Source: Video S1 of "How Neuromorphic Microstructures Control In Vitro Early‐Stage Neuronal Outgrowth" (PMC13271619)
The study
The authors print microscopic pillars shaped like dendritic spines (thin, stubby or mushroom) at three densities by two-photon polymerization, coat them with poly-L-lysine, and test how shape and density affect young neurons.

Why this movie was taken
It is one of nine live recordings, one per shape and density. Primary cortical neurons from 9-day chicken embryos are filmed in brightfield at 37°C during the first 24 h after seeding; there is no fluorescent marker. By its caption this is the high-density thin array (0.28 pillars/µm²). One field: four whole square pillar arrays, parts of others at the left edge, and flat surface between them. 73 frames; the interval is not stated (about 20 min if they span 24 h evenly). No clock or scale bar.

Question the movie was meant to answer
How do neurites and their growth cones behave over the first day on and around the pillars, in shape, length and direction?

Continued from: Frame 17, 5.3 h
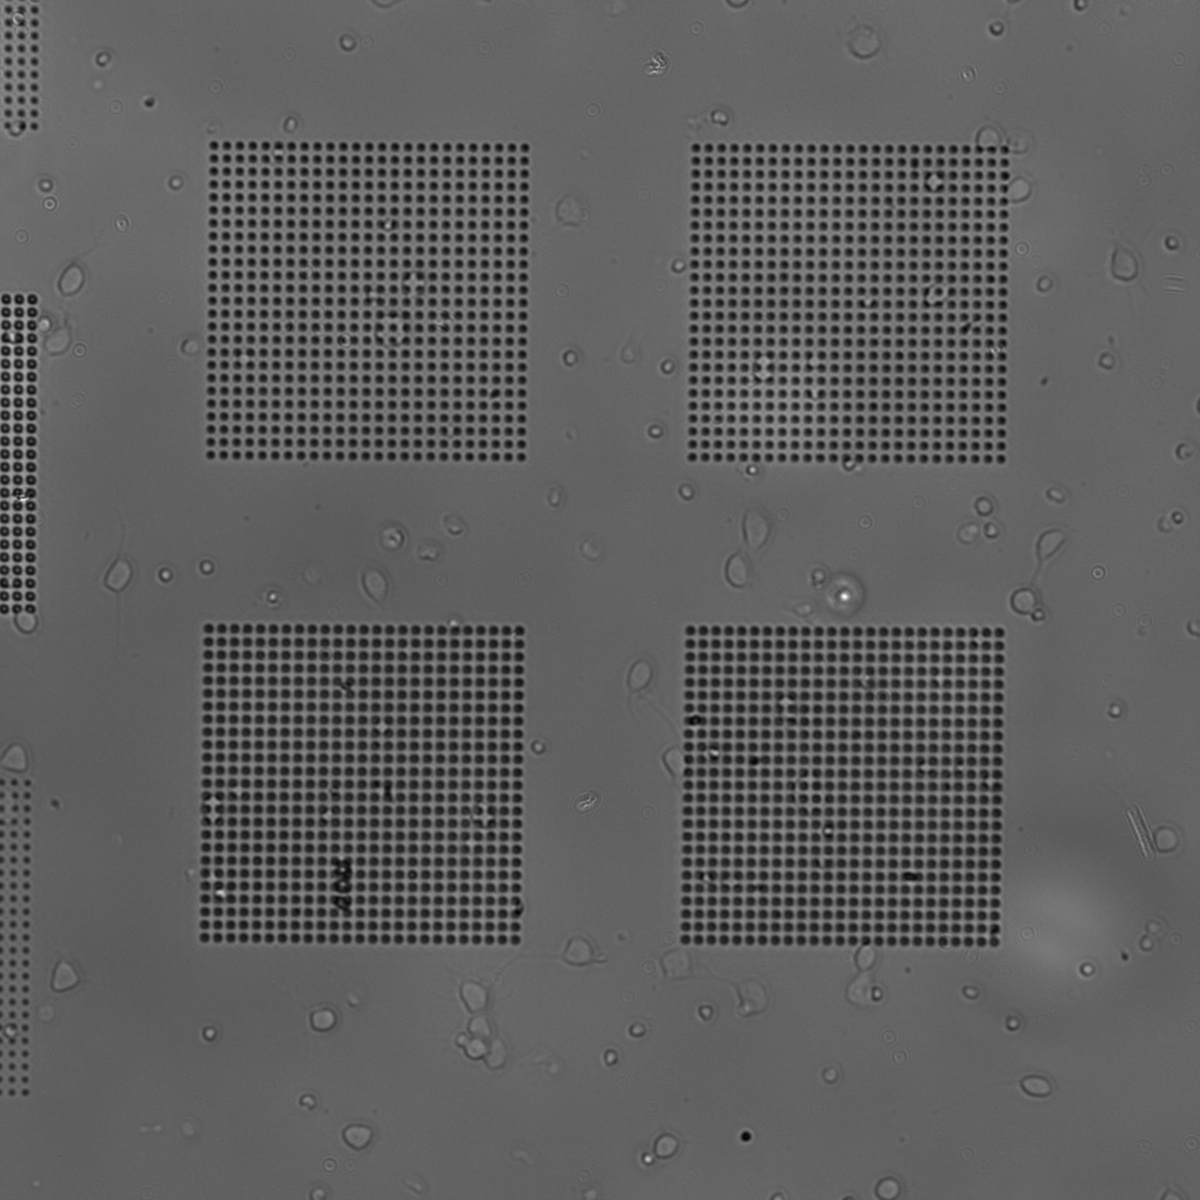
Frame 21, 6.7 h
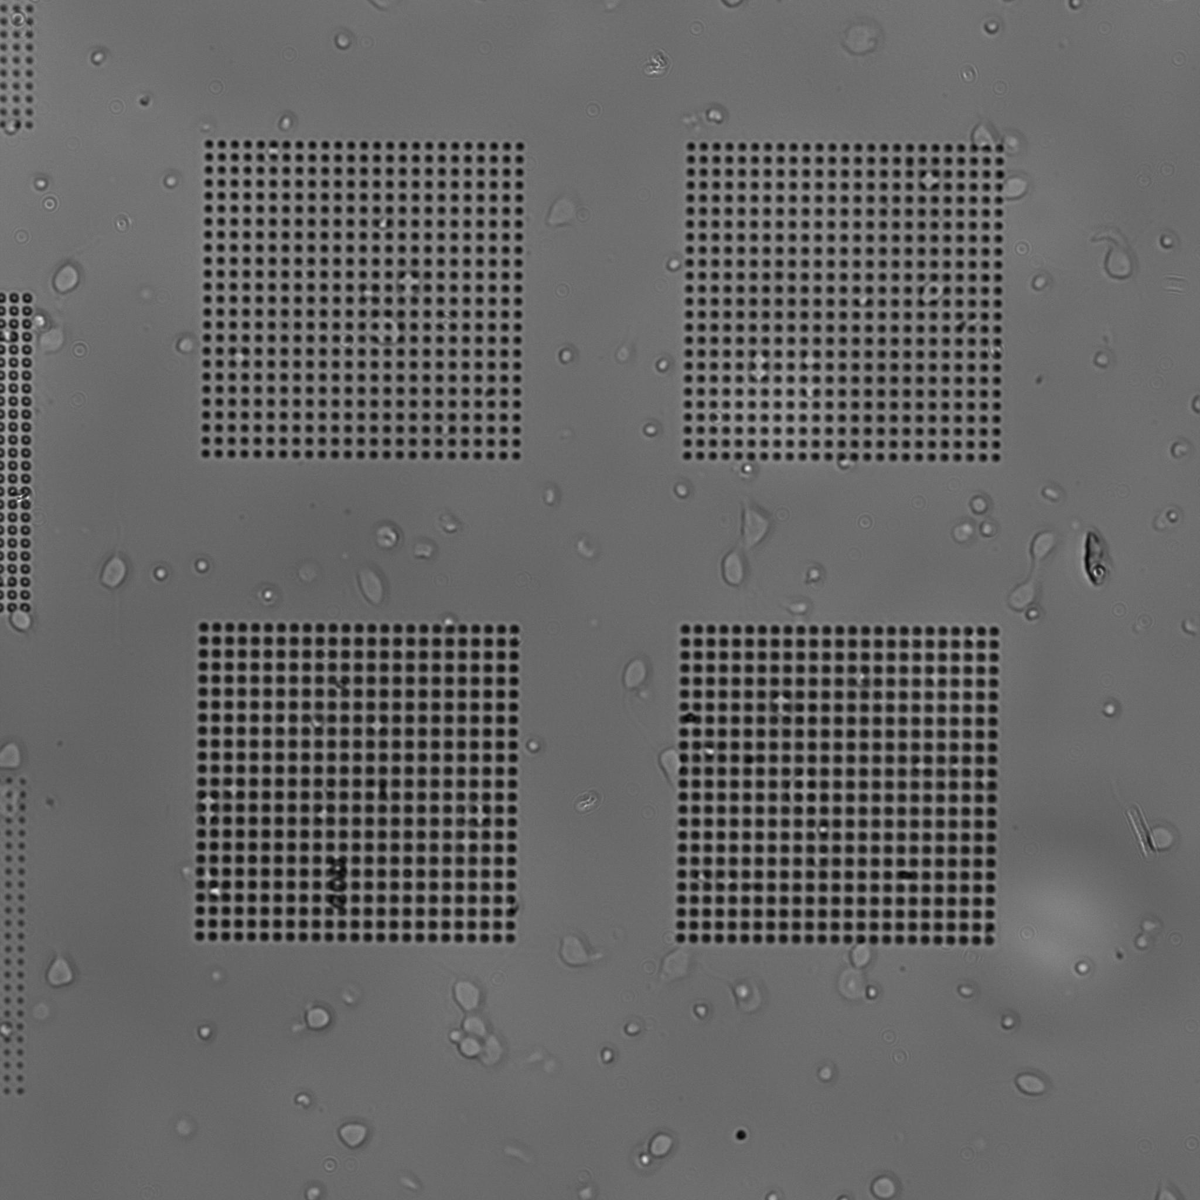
The neurons continue to convert thin contacts and processes into thicker, load-bearing shapes. Near the lower right array's upper right corner, the lower cell of the linked pair goes from round to drawn out towards its partner by 5.7 h, looks lobed at 6.0 h, then stays stretched along a thicker bridge. In the close pair above that array, the upper soma becomes triangular and shows a fine process pointing away from its partner. Actomyosin tension between opposing adhesions would explain both shapes.

To the right of the upper right array, a neuron's pointed tip is replaced by a broad, curved body. This looks separate from the soma when it appears at 5.7 h and joins it as a hook towards the pillars by 6.3 h. It is probably a collapsing or turning growth cone, though a fragment lodging on the cell could look alike. The hook ends well short of the array, so attraction remains unproven.

The out-of-focus body above the lower right array is gone by 5.7 h, so it was probably drifting, not settling as I suggested. At 6.0 h, near floor focus, the neurites among the posts of both right-hand arrays were still in place; they fade with the others by 6.7 h.

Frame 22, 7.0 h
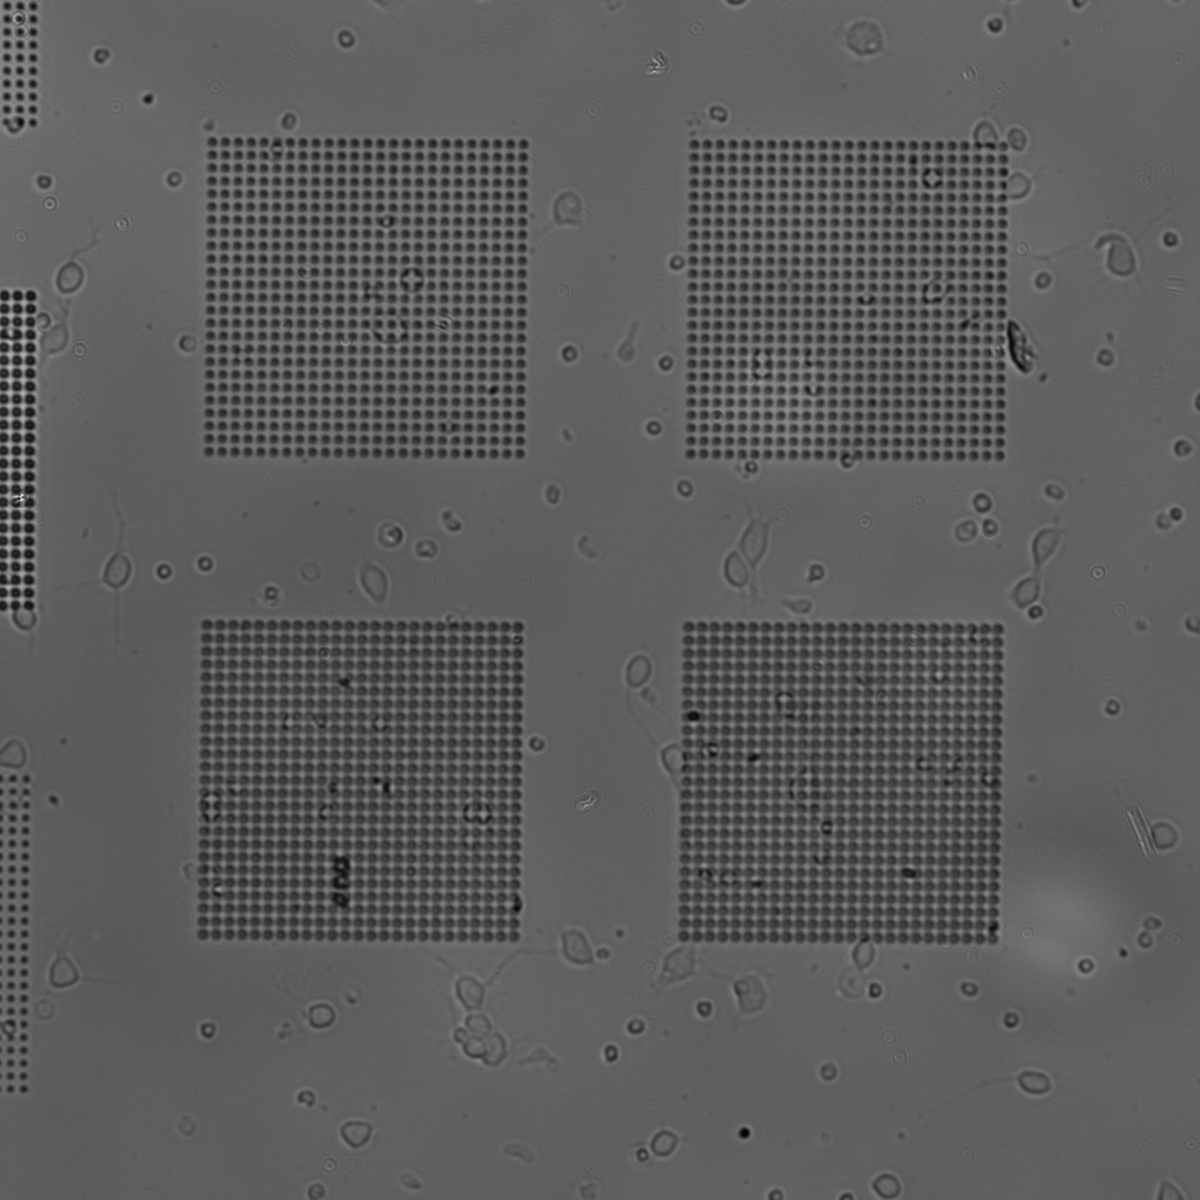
The upper neuron of the close pair above the lower right array moves its soma about one and a half pillar spacings towards its partner and that array. The tapered bridge is gone by 7.0 h, and the cell is a spindle lying against the partner's upper half. A thin process points away at its upper end, and another runs ahead of the soma, down past the partner towards the pillars. This resembles the cell body being drawn along its own leading process, probably by actomyosin and microtubule motors, so the earlier 'bridge' may have been that process passing the neighbour rather than a firm contact. In the linked pair near that array's upper right corner, the upper soma lengthens into the bridge, which shortens.

Sharper focus reveals bipolar and multipolar neurons on the lanes, so many faded neurites had persisted. Right of the upper right array, the hooked cell has a long, fine neurite ending about two pillar spacings from the edge. Attraction remains unproven, since others, such as the lower right neuron's long neurite, run away from arrays. Among the posts, the column-aligned link in the lower right array and the oblique neurite in the upper right array have also persisted.

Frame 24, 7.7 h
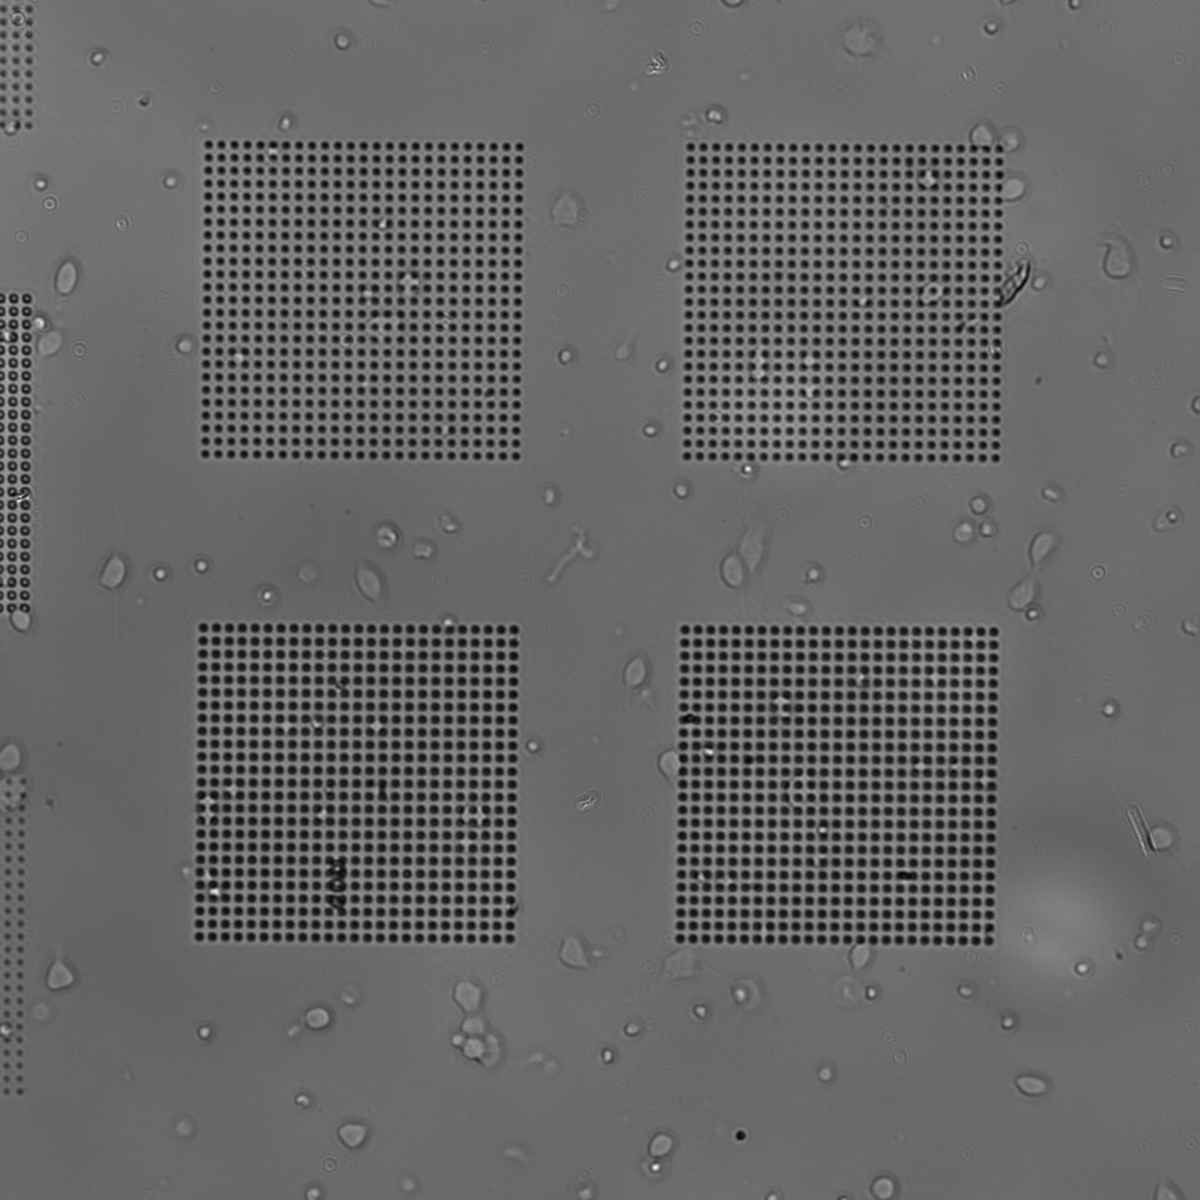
The neurons largely hold the shapes they had built, and the quick soma movements of the past hours pause. In the close pair above the lower right array, the spindle-shaped neuron stays against its partner's upper half. Its upper end looks broad and pale, perhaps a flattened lamella gripping the polylysine. The linked pair near that array's upper right corner remains joined, its lower soma still tapered towards the other, so tension and adhesion are probably close to balance.

Long neurites on the lanes, including those of the bipolar neuron left of the lower left array, were still traceable at 7.3 h and faded together by 7.7 h as the focal plane shifted, so this is not collective retraction. A branched body appears between the four arrays within one frame, near a faint oval body. It is more likely a drifting fragment or process remnant than new outgrowth. Neurites among the pillars cannot be judged in this focus.

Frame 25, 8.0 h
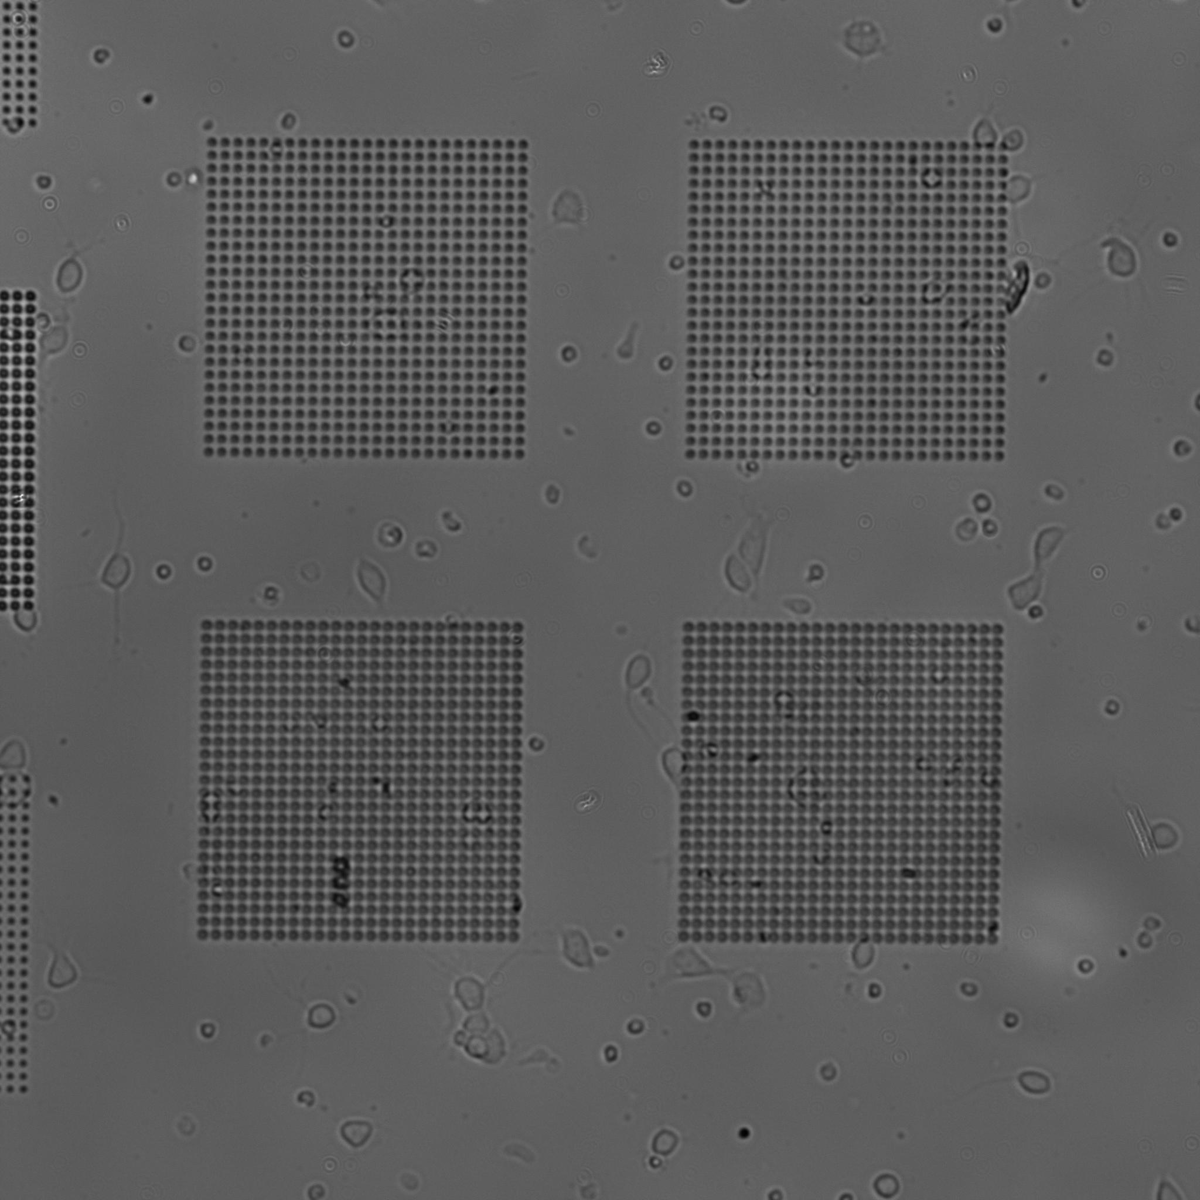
The neurons have kept the neurites that seemed to vanish at 7.7 h; the focus has returned to the floor, so most of what reappears is persistence, not 20 min of growth. The bipolar neuron left of the lower left array again has long, opposite processes, a shape that probably depends on microtubule-stabilized shafts. In the close pair above the lower right array, the spindle's upper end carries several splayed fine threads, so it is probably a filopodia-bearing end rather than only the flat lamella I proposed.

Real shape change is clearest in the linked pair near that array's upper right corner: both somata become more angular and the link between them broadens, consistent with renewed actomyosin pull. Left of the array, the curved strands joining a neuron to the soma at the outer pillars, present since the start, are visible again. The branched body between the arrays has gone, supporting drift.

At the upper right array's right edge, neurites from both sides now converge. The hooked neuron's long neurite lines up with a new process from a soma inside the array, and a thread from the edge neuron runs down to the same place. This looks like contact across the pillar boundary, although membranes are not resolved.

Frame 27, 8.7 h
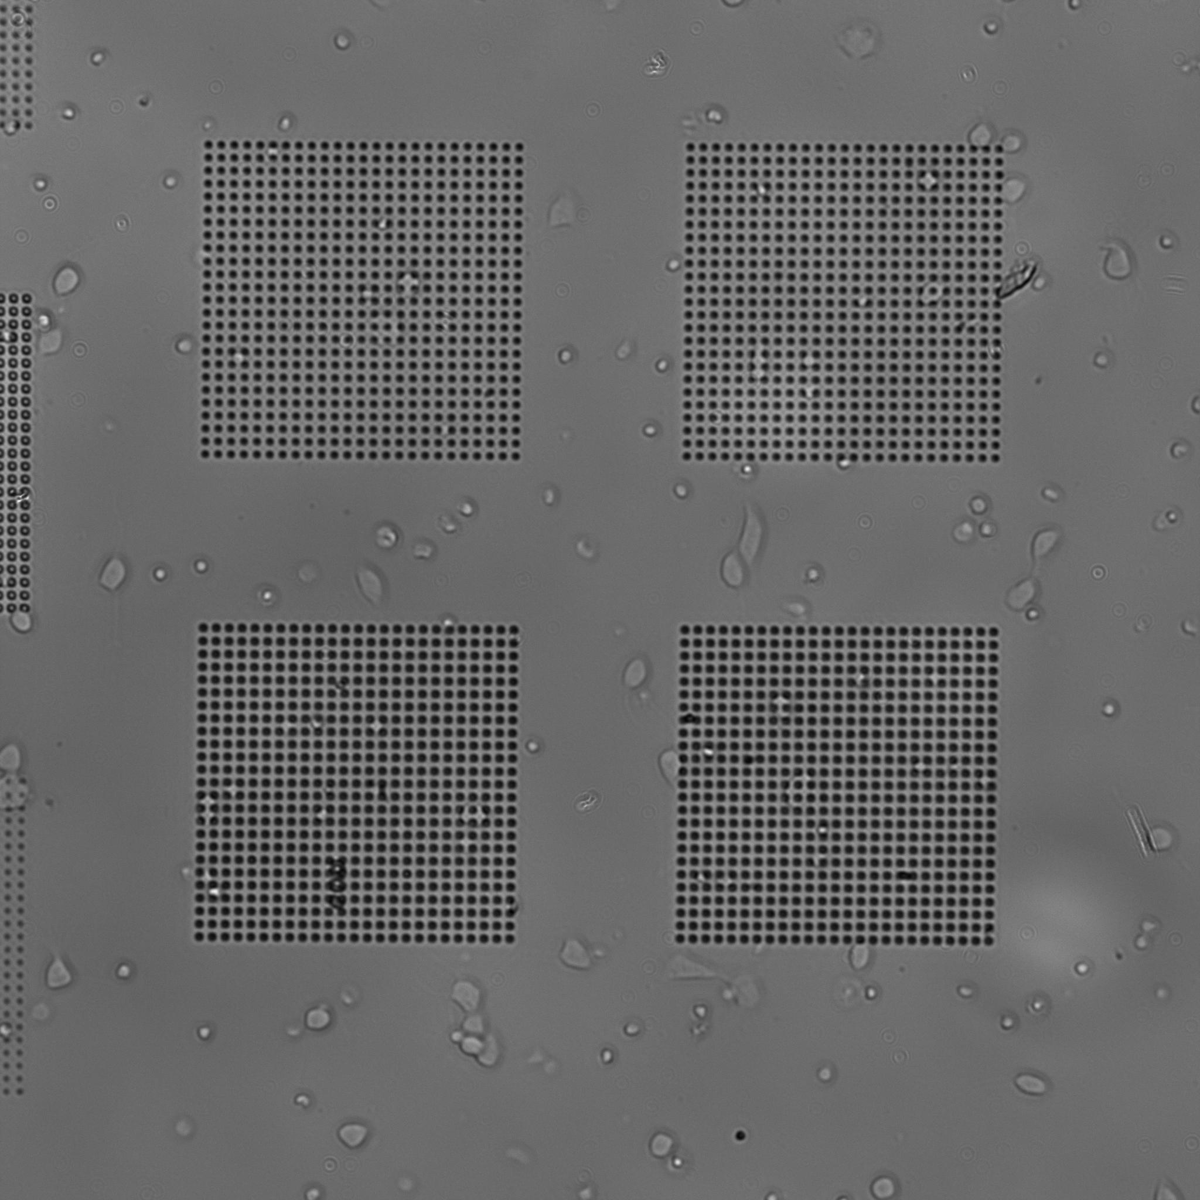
The neurons mostly hold their shapes, with slow changes in the pairs that were already moving. In the pair near the lower right array's upper right corner, the broad link narrows to a thin strand by 8.7 h and both somata regain smoother outlines, as if tension relaxed without breaking the contact. Above that array, the spindle-shaped neuron looks slimmer and shifts back, by a little over one pillar spacing, away from the array and towards its thread-bearing upper end. Pull from that end could explain the reversal, though the changing focus makes its outline less certain.

Neurites fade steadily through 8.3 h across the field as the focal plane moves, so collective retraction is unlikely.

A few small round bodies appear on the lanes, including one below the far-left arrays; they may be late-settling cells or debris. Among the pillars, several bodies resolve as spots or four-lobed shapes filling gaps between posts, supporting lodging there. The single-gap ones are smaller than the lane somata, so not all need be neurons. Neurites between the posts cannot be followed in this focus.

